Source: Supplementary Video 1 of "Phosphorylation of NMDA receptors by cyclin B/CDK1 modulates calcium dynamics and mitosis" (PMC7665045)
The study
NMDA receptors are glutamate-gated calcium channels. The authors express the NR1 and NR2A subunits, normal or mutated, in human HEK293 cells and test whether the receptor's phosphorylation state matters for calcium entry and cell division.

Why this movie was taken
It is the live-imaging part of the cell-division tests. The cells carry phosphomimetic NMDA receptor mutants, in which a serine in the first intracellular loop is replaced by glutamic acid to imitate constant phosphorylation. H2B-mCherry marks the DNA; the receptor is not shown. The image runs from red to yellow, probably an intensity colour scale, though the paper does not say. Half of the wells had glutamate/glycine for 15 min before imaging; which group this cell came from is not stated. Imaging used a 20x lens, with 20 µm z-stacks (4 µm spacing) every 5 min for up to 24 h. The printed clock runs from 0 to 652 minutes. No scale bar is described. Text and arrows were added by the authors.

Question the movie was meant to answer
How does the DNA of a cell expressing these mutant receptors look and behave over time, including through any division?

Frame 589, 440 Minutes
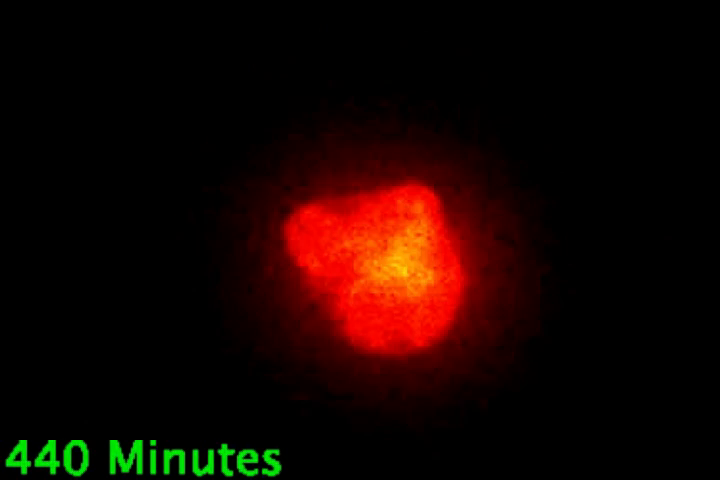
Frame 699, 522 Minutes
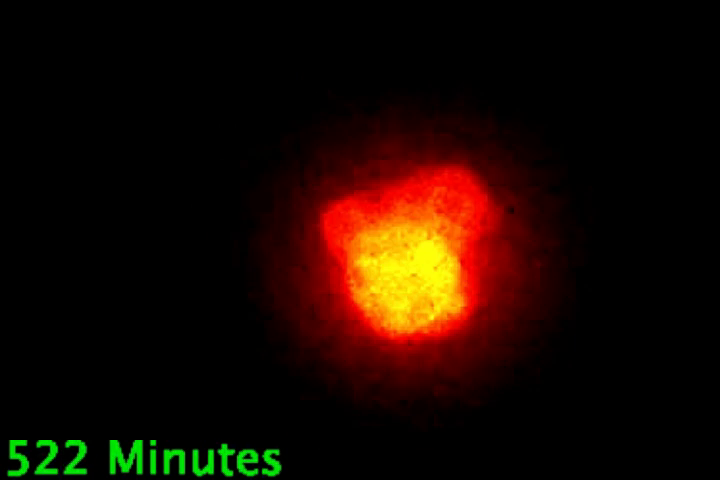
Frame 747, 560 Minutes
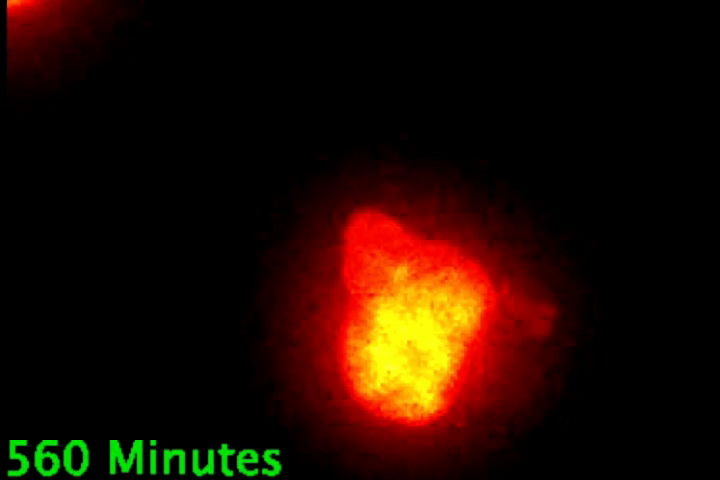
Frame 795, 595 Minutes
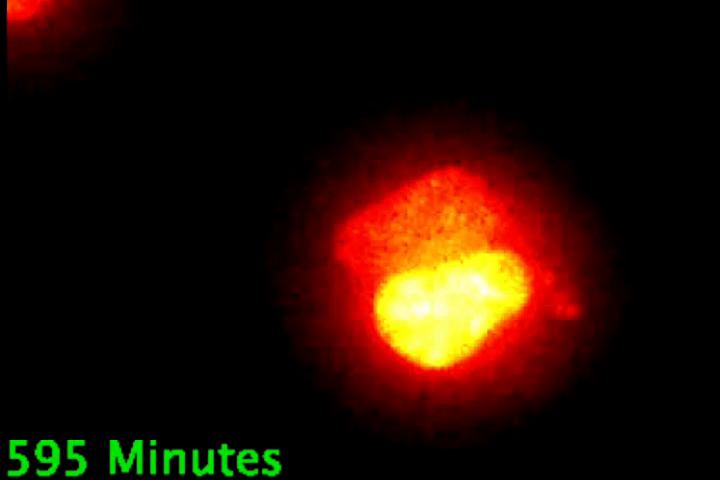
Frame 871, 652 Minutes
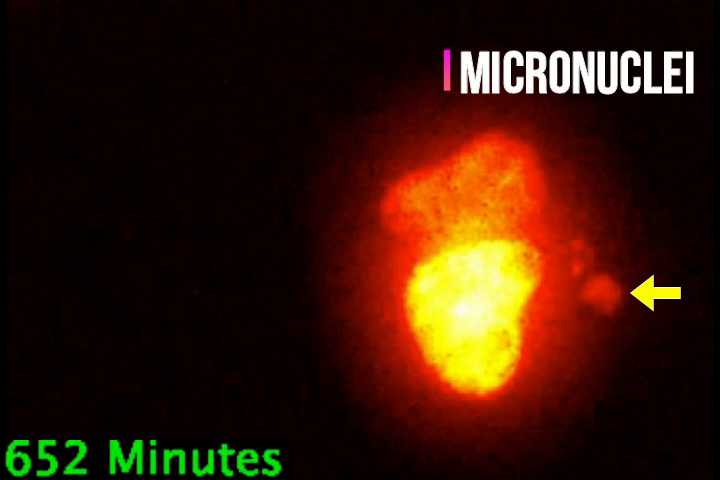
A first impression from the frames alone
Sister nuclei that looked alike in anaphase end with very different H2B-mCherry levels, and the small bodies are dimmest. Seen: the anaphase masses have similar size and brightness at 147-202 min. By 595-615 min one nucleus is near the top of the display scale, its partner is much dimmer, and the small bodies are dimmer still. Known: micronuclei and badly assembled nuclei can have weak import, and new histone must be imported. Inference: if both nuclei share one cytoplasm, the inequality must be nucleus-autonomous, for example unequal import or asynchronous S phase. If they are two cells, unequal reporter expression could suffice. The dim nucleus is also the more lobed and angular one, which would fit an envelope or import defect. Thickness and focus remain strong alternatives.

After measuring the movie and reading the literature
Sister nuclei start equal, end unequally bright
In one filmed cell, two daughter nuclei that started with nearly equal fluorescent DNA label looked about two to three times different eight hours later, perhaps because sister cells made the label at unequal rates, but overlap of the nuclei and a shared cell were not ruled out.

This is one division in one movie, with no control. The tests that would settle it, summed raw stacks, a membrane marker and an import reporter, cannot be run. A check for overlap of the nuclei was run and does not exclude it.

What is seen: a cell carrying transiently expressed H2B-mCherry passes through a troubled mitosis. At 147 and 202 minutes its two chromosome masses match within 3% in core brightness and 6% in sum. At 595-615 minutes one region is 1.76-1.85 times brighter in raw display units in six of six images, 2.2-3.0 times after halo subtraction. These are repeated views of one pair. The earlier baseline is not perfectly flat: halo-corrected core ratio reached 1.32 at 287 minutes. Clipping is negligible.

Several measurements weaken the first reader's picture. The contrast grows gradually from about 445 minutes, while the nuclei overlap. A 17% rise at 592-595 minutes with a shrinking outline looks optical. The edge of the bright region is 20-24 pixels wide, broader than earlier nuclei, and sharp over only 25-60 degrees, so a hidden dim nucleus beneath is possible. Against pure stacking, the bright core exceeds twice the dim core in six of six images, by 1.09-1.49, on an uncalibrated palette. The small bodies are dimmest only in raw values. Nuclear identity is lost in the overlap.

Total signal falls until about 300 minutes, then climbs, doubling in about 128 minutes at the end. Both regions gain, the bright one more: its sum goes 3.06 to 6.96, the dim one 1.46 to 2.32. The divergence therefore accompanies new label.

Cause is inference. The label plasmid was delivered by Lipofectamine about 36 hours before imaging, and transfected plasmid foci are known to be shared unequally at division. Two sisters with different expression would begin equal and drift apart; I give this about 45%. Optical overlap gets 28%. One binucleate cell with unequal nuclei gets 17%: the nuclei reunite and the halo waist vanishes, but blurred light cannot show a membrane. Import defects are known for micronuclei, and are untested here.

The source paper uses the video only for lagging chromosomes and micronuclei; Figs 7 and 8 and the supplements show no live H2B intensity. The nearest opened paper is PMC10559310. What remains new is a single example with an ordinary explanation available.

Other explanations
1. Mainly optical (overlap, thickness, focus), about 28%, raised after the check. For: edge of the bright patch is wide, 20-24 px, sharp over only 25-60 degrees; 17% one-step rise with shrinking area; early bright patch lies in the overlap zone; 20x, 4 um spacing, projection for the movie unstated. Against: bright exceeds twice dim in 6 of 6 images (1.09-1.49), though the palette is uncalibrated; total signal rises smoothly, which stacking alone should not give in a sum projection.
2. One binucleate cell with a nucleus-autonomous difference (import/envelope defect or asynchronous S phase), about 17%. For: touching nuclei, single round halo, lagging chromatin, lobed dim nucleus. Against: no membrane, import or S-phase marker; the dim nucleus still gains label; a round blurred halo is also expected from two touching cells.
3. Unequal chromosome segregation, about 5%. For: lagging chromatin. Against: anaphase sums within 4-6%.
4. A third bright cell moving over the pair, or condensation before death, about 5%. For: a bright neighbour appears at the top-left corner from about 532 min. Against: it stays in the corner; nuclear area grows.

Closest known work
Nearest opened: PMC10559310 (passages): transfected plasmid foci are asymmetrically partitioned when mammalian cells divide. Same: transient transfection, division. Differs: follows plasmid foci, not the H2B-mCherry product. What is left as new: only one example of sister nuclei diverging in H2B-mCherry after an abnormal division, cause untested.
PMC4932973 (not opened; known from the reference list in a check, not in open collection): title states asymmetric partitioning of transfected DNA.
PMC8080619 (passages): lagging chromosomes lack non-core envelope proteins and import poorly. Differs: micronuclei, not a main nucleus.
PMC10322708 (passages): micronuclear pore, import and transcription defects. Differs likewise.
PMC4773363 (opened): abnormal H2B-GFP division giving a binucleate daughter; no unequal brightness described.
PMC8491657 (abstract only): fly neural stem cell sibling nuclei differ in size and envelope; programmed, different system.

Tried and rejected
Rejected: clipping; bleaching as the cause of a rise; repeated frames (about five file frames per 2.5-min clock step collapsed, annotated freezes excluded). Disfavoured: unequal DNA segregation. Dropped claims: small bodies dimmest; that the bright outline simply borders background on its lower side, since the edge test gave a sharp edge over only 25-60 degrees; that the dim nucleus barely changes, since its sum rises 1.6-fold. Inconclusive: halo shape as a one- or two-cell test; edge test for overlap, weak in its synthetic control. Far background is zero and cannot test display gain. One script stopped on an empty mask and was rerun. Literature searches did not show unequal whole sister nuclei in one human cytoplasm, which does not prove absence.

